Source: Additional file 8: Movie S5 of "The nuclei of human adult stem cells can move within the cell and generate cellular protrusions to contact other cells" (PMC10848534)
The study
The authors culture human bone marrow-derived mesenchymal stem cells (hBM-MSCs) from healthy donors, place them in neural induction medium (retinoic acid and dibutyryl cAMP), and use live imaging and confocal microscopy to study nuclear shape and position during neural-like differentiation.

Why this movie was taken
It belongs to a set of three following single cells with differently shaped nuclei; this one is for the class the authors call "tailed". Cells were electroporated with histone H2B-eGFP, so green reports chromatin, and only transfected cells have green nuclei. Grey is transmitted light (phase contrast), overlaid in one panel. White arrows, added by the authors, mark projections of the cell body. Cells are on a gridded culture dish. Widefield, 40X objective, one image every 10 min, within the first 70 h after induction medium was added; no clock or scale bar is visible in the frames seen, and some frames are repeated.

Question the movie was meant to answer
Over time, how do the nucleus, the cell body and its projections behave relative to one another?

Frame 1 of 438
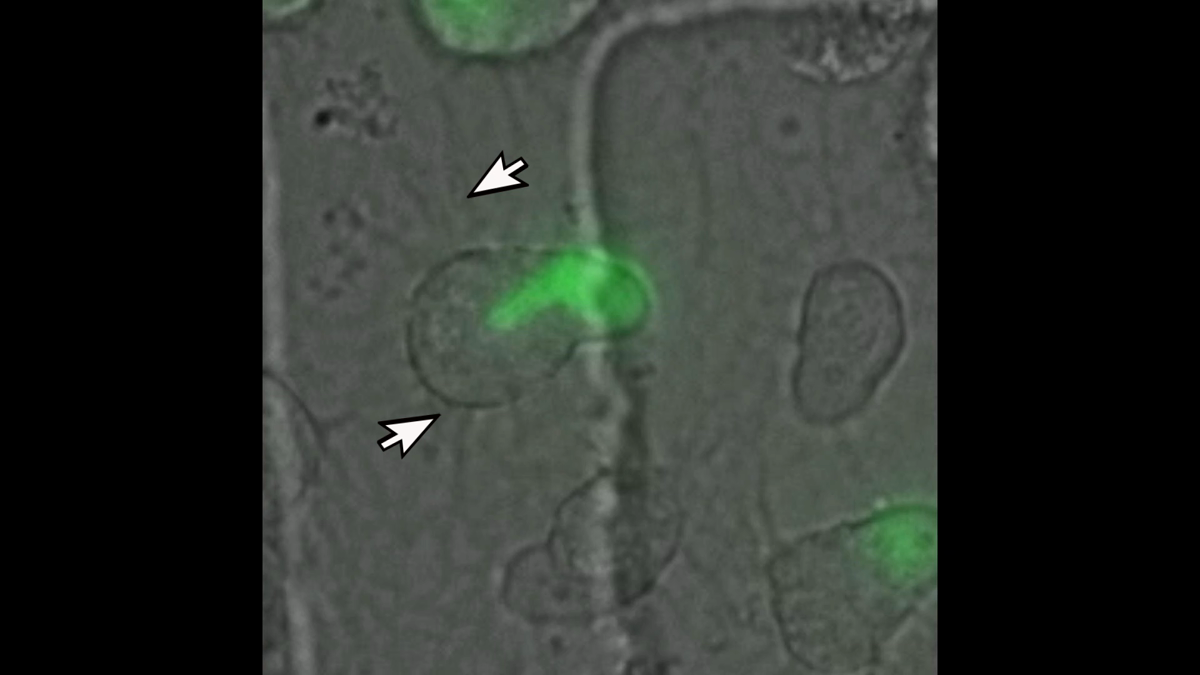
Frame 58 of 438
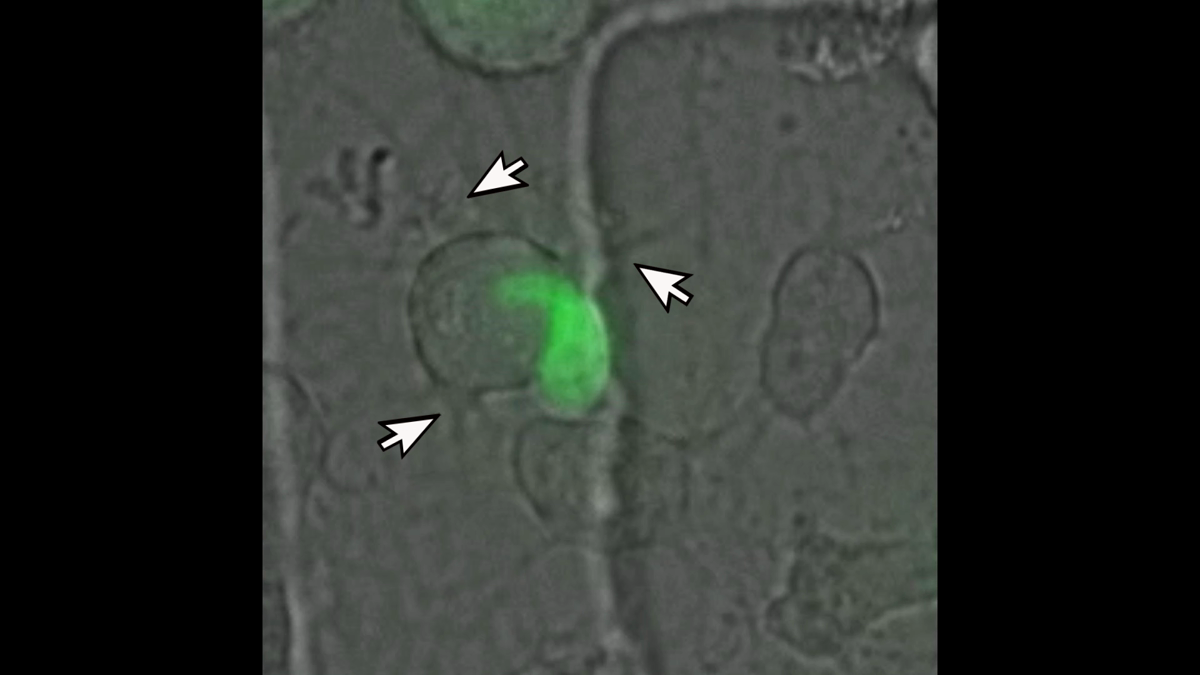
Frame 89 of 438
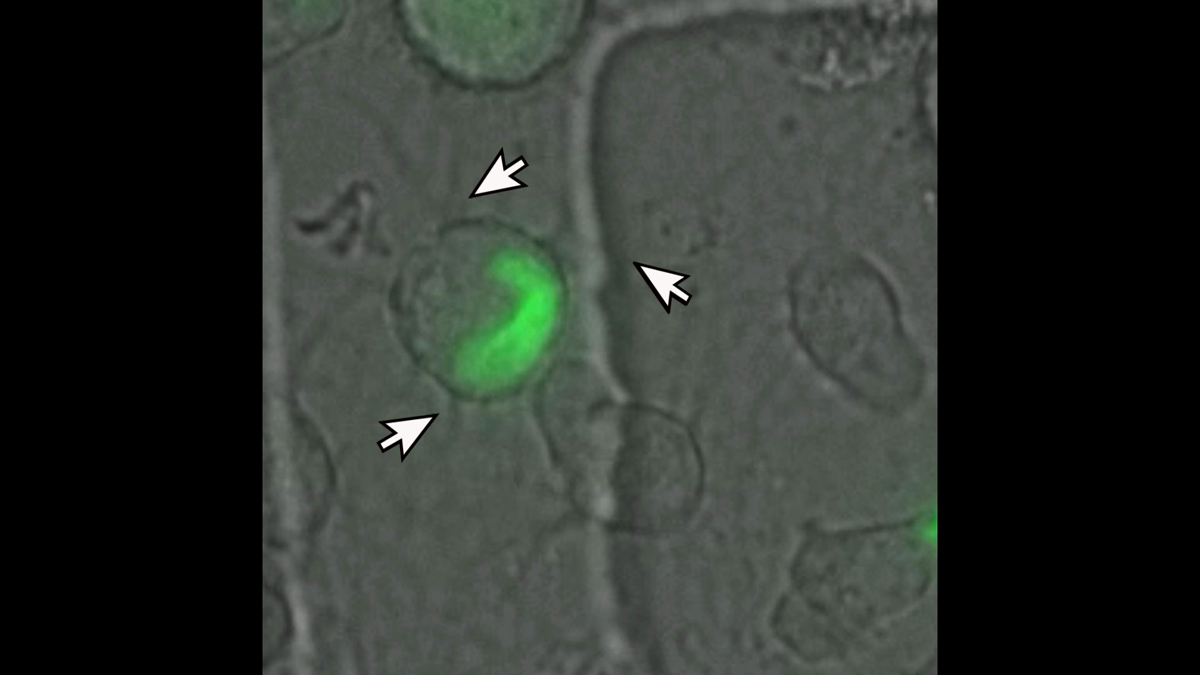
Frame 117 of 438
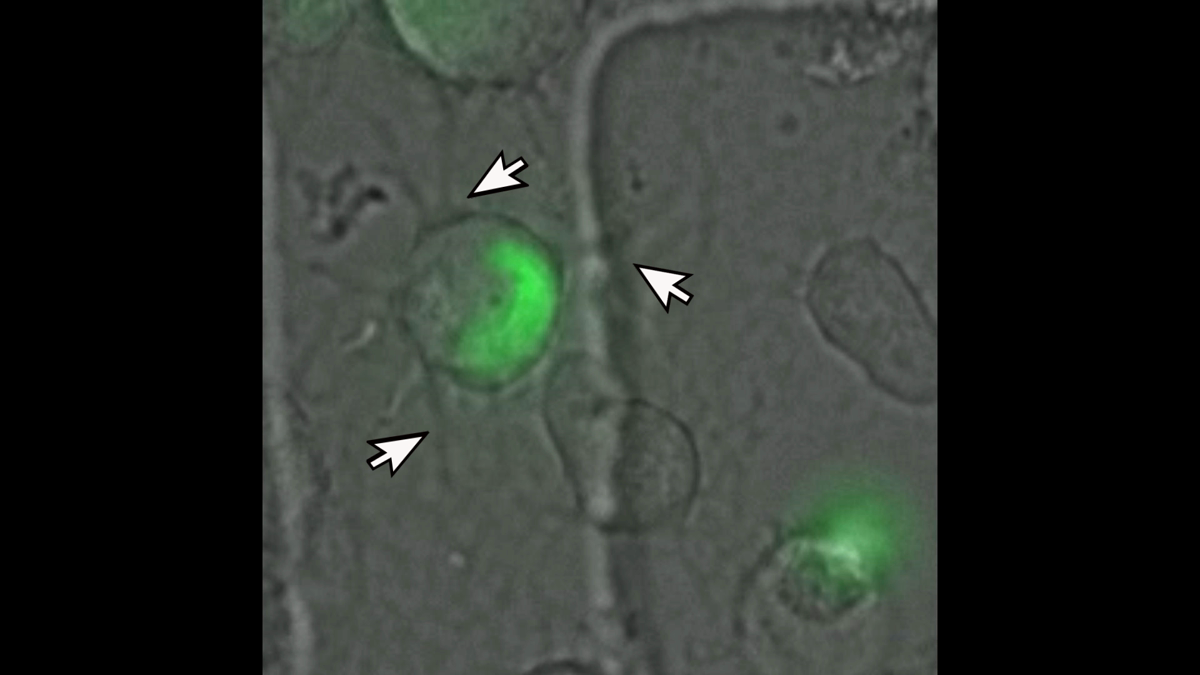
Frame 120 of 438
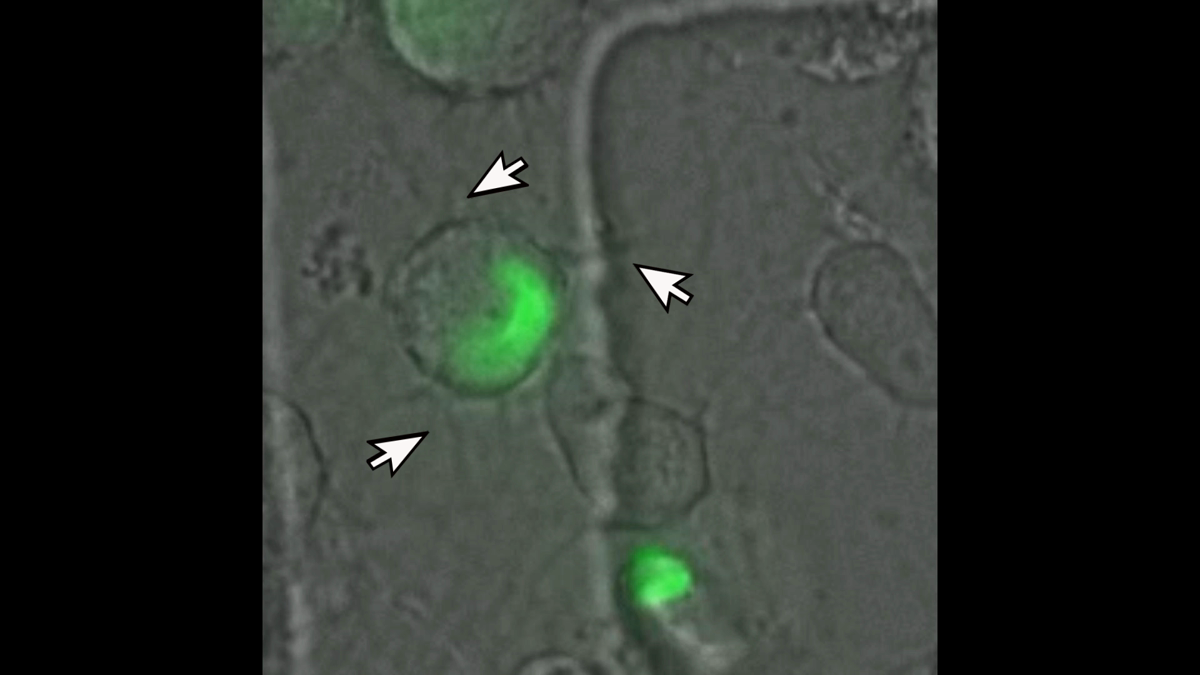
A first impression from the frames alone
The nucleus makes just over one net circuit around the cell margin in one direction, with its broad head always ahead and its tail always behind. Seen: the chromatin-rich head goes from the grid-line flank to the lower pole, the opposite flank, the top and back past its start in about 11.5 h. Reversals are short (e.g. frames 112-117, 212-224). In the sampled frames the head and tail never swap order, so the nucleus moves like a comet. Known: nuclei rotate in many cells, often through dynein or actin flow, but a persistent sense tied to a permanent shape polarity is less expected. Inference: the tail may be produced by the motion, as a lagging part drawn out behind a pulled head, or a pre-existing tail may set the direction. Either way, 'tailed' could mark a moving nucleus.

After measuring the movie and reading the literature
Nucleus circles inside its cell; tail not needed
In one rounded human stem cell a tailed nucleus circles for just over one turn with its broad end mostly ahead, but nuclei without tails circle too (in either direction) and four other tailed nuclei do not, so the tail is not a marker of the motion.

The decisive test, stopping the turning by drug or LINC disruption and watching the tail, cannot be run on these movies. What follows is kinematics, mostly from one cell.

The pattern is real. Over 70 distinct images and 11.5 h, the long axis of the nucleus turned 437 degrees clockwise on screen, its broad end 416 and its centroid 396 about the cell. All 12 hourly blocks were clockwise, and the two ends were never confused. Marked projections stayed put; cytoplasm could not be measured.

The first reading overstated it. The nucleus stalled for about 1.7 h and swung back up to 39 degrees, tail first, and the tail nearly vanished at about 3 h. Head-first holds for the net circuit only.

The comet idea is not supported. In the one backward episode the nucleus kept its length and asymmetry (158-168 px against 160 forward), and centroid speed did not track shape. Two things point the other way: length rose modestly with axis speed (rho 0.45), and the tail was shortest near the early pause.

Other cells are more telling. A tail-less nucleus in Movie S4 made 613 degrees clockwise. Another, printed in Fig 4, made about two counterclockwise turns. The lobed nucleus of S6 turned 278 degrees in 7 h, then showed no significant net turn for 26 h. Of five tailed nuclei seen, only this one completed a visible circuit: the S9 tail formed while the axis turned 40 degrees, and those in S11, Fig 6 and Fig S4A persisted without one. So a tail is neither necessary for circling nor a marker of it. Whether it can set direction remains untested, because no second tailed nucleus circled.

The simplest account, inferred, is an ordinary internal rotation carrying whatever nucleus is present. A stable crescent turned one way keeps one end ahead, so head-first counts once. I had considered a shared clockwise handedness; the Fig 4 cell contradicts it (3 clockwise, 1 counterclockwise).

The paper prints this circuit as stills (Fig S3B) and says nuclei change position while projections do not. I found no mention of direction, turns or leading end. The nearest known result is Caco-2 nuclei rotating clockwise at about 50 degrees per hour for over 8 h through actomyosin, against about 38 here. The same group reported nuclei and largest lobes leading in migrating cells. What remains new is modest: measured circuits in a few rounded, author-chosen stem cells, in both directions, with or without a tail.

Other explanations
1) Motion draws out the tail (about 12%). For: head in front over net circuit; rho 0.45 of length with axis speed; tail shortest at the early pause. Against: full tail while backing up; S9 tail forms with 40 deg of turning; tails without a visible circuit for about 24 h (Fig S4A) and about 16 h (Fig 6, +49:20 to +65:40); S11 tail swings to and fro (tracking noisy). 2) A pre-existing tail sets the direction (about 12%). For: this 1 cell; largest lobe leads in migrating cells of this type. Against: tail-less nuclei keep a direction without it (2 of 2 circling tail-less cells). No second circling tailed nucleus, so head-first versus tail-first cannot be tested. 3) Whole cell rolls or cytoplasm circulates. Rolling under 6%: projections stay. Cytoplasm circulation stays possible and is compatible with the main explanation (Caco-2); my measurement failed. 4) Artefact under 3%: centre-free axis and 69/69 continuity.

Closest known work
PMC12387757 (eLife 2025, opened at passages): isolated Caco-2 nuclei rotate clockwise with the cytoplasm, about 50 deg/h for over 8 h, none counterclockwise; actin and myosin II needed, microtubules not. Same: persistence, rate, duration. Differs: spread epithelial cells spinning in place, one handedness; here rounded MSC-derived cells, an off-centre bent nucleus that orbits, and both senses occur. It cites counterclockwise rotation in human foreskin fibroblasts. PMC9712539 (Sci Rep 2022, opened at passages): same group and cell type; nucleus and largest lobe at the front in migration; no circling in passages read. PMC10848534 (source, opened). Abstract only: PMC6432717, PMC12101784. Left as new: only the measured circuits in rounded MSC-derived cells and their lack of dependence on a tail.

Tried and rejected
Fixed clockwise handedness, which I first drew from S4, S5 and S6, is withdrawn: Fig 4 turns counterclockwise. Lobed S6 as a steady circler: rejected, 278 deg in 7 h, then 103 deg in 26 h (17/26 hourly blocks, p 0.24). Circle fit at 38-62 px failed, redone. Polar correlation for cytoplasm: uninformative. S11 motion along the tail axis: 36-39% head-first, but head positions jump, so not used as evidence. Tail shrinks when motion stops: fits the early pause, not the later stall. S15 judged by eye only. Dynein/LINC rotation searches returned nothing relevant.

